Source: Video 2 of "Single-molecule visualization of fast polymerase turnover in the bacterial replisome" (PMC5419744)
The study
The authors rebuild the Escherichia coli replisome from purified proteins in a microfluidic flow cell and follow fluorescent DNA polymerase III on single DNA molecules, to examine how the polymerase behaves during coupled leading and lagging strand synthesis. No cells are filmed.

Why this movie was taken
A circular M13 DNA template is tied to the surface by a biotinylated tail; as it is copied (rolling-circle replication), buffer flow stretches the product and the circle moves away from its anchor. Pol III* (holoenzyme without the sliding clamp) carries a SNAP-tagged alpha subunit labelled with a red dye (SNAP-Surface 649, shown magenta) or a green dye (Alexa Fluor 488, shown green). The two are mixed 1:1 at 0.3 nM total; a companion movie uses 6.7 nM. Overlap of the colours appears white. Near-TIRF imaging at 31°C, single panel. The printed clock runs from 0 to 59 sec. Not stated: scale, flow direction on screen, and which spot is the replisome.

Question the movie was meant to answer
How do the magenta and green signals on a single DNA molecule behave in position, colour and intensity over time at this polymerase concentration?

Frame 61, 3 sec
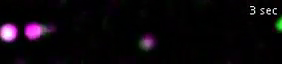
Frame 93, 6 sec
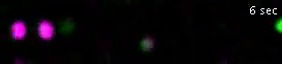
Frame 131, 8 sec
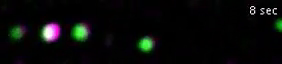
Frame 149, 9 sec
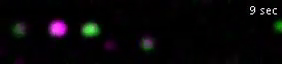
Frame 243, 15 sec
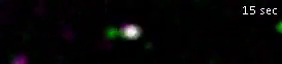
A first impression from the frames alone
Early advance of the leading site is nearly uniform lengthening of the whole visible tether, not growth at the front alone. Seen (estimated by eye from the sheets): the outer-to-mid gap grows from about 1.5 to 2.7 spot widths while the mid-to-leading gap grows from about 1.1 to 2.4. Their ratio stays near 1.1 to 1.3, and the outer partner barely moves. Established: a fork adds new DNA only at its own position, so older product between two bound polymerases should lengthen only if tension or DNA form changes. Inference: much of the advance that made this spot the replisome candidate may come from rising tension as product adds drag, or from compact single-stranded product being filled to duplex along the tether. This qualifies the notes' reading of the steady advance as synthesis at the leading site.

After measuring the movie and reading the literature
DNA behind the copying machine lengthens too
On one filmed DNA molecule, a stretch already behind the moving copying machine lengthened for about eight seconds almost as fast as the stretch at the front, most likely because growing drag pulls loosely stretched DNA straighter, so the front spot's speed alone can overstate copying.

Two tests this finding needs cannot be run on the film: DNA or single-strand protein was not stained, and flow and nucleotides were not changed. A third, comparing tension with gap filling by model, came out level. Cause is therefore open; motion is what is seen, on one molecule.

In this assay a replisome spins out a DNA tail that flow pulls straight. New template is released only at the fork, so polymerases left on the tail should sit still. One did not. Between frames 93 and 195 the leading spot advanced 6.2 px/s, the middle spot 2.9 and the outermost none (-0.1±0.2). The gap behind the middle spot grew at 3.0 px/s, that ahead at 3.4. The three jitter together (r 0.85-0.99), and a surface-fixed spot hardly moved. Nearly half of the apparent replisome advance was thus lengthening behind the middle site.

It is not lengthening of the whole tether. The outer site stayed, the gap ratio drifted, and the middle site slowed sharply near frame 208 (188-217) while the leading spot ran from 108 to 138 px. Later it crept again, 73 to 87 px.

Rising tension explains this at least as well as anything else. A worm-like-chain tether growing only at its tip fits as well as one with an added filled gap (BIC 68.3 against 69.0), and the fit to earlier frames foresaw the later creep. But it needs DNA stretched to about a fifth of its length, whereas the paper's stained 7 kb molecules span 2.1 µm, nearly full extension. With 80% extension imposed it fails (BIC 128), and it predicts an outer drift outside the measured range.

The main rival is a compact single-stranded gap being filled to duplex between the outer and middle sites. It suits the fixed outer site, the sharp slowing and the loss of outer signal at frames 189-193, and helps at high extension (BIC 99). It does not explain the late creep, needs an unusually long gap, and rests partly on rates that are uncertain because the paper appears to plot this molecule on both 60 s and 30 s axes.

In Video 1, one of two interior gaps grew from about 30 to 50 px while its neighbour changed by 3, but part was a step and it later shrank to 38; this is weak repetition.

The paper plots the sloping line in Fig 4B, yet the passages read describe left-behind polymerases as horizontal lines. The closest later study infers gap filling and could not resolve it (PMC6486552). What remains new is the measurement: tip speed is not always fork speed.

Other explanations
1) A compact single-stranded gap between outer and mid is filled to duplex (about 0.30). For: outer site fixed while only the rear gap and the front grow; sharp slowing near the loss of outer signal; polarity permits it (inferred: the lagging-strand polymerase works toward the anchor); at 80% extension an added local gain improves the fit (BIC 128 to 99). Against: no gain in BIC when extension is free (69.0 vs 68.3) or at least 60% (79.7 vs 78.5); even with it the 80% fit is poorer than the free tension fit; about 3.5 kb is long against a 1.3 kb Okazaki fragment; it does not by itself explain the late drift of mid; leading sped up after the rear gap stopped, so the match to a single polymerase rate is weak; no DNA stain or SSB signal.
2) Release of a surface-stuck or looped segment (about 0.15). Video 1 shows abrupt jumps (frames 318, 348), but the change here is smooth for about 8 s.
3) Mid site is itself an active fork, or the site passes between polymerases (about 0.07). It stays near 66-69 px when signal returns; not excluded.
4) Drift, registration, flow step or separate molecules (about 0.03). Argued against by the fixed spot, colour correction and correlated jitter.

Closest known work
Nearest opened: PMC6486552 (passages), a rolling-circle assay described in matching terms, states that solution polymerases fill gaps in incomplete Okazaki fragments and that stained continuous-flow data cannot resolve them. Left as new: only the measured motion of an interior site on one molecule.
PMC5419744 (source, opened): plots the motion, does not comment on it in the passages read.
PMC12377632 (opened in passages): extension of flow-stretched DNA and a cited study with several labelled sites along the contour; no replication. Relevant to the tension reading.
PMC3919610 (opened in passages): lagging-strand elongation faster than leading; Pol III 570 nt/s on M13; cites gaps below about 1 nM Pol III; bulk assays.
PMC4041431 and PMC5403216: abstracts only.

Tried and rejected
Changed on re-check: I first put gap filling ahead of tension. A model comparison including the late frames came out level, and tension foresaw the late drift of mid, so gap filling was lowered from 0.45 to 0.30. Stage drift and colour offset: too small. Uniform lengthening of the whole tether: rejected by the outer site. Gap coupling throughout: rejected after frame 208. A first coarse tension fit (rms 1.7) was replaced by exact integration. An edge-based tip tracker was contaminated by the fixed spot and discarded. The joint fit before frame 93 split the unresolved pair badly; red-only fits were used. Match to one polymerase rate: not used as proof. The late tip position is a median over several overlapping spots and is rough; the far leading spots beyond 225 px are underweighted. Tests needed but impossible here: stained DNA, labelled SSB, flow change, nucleotide withdrawal.

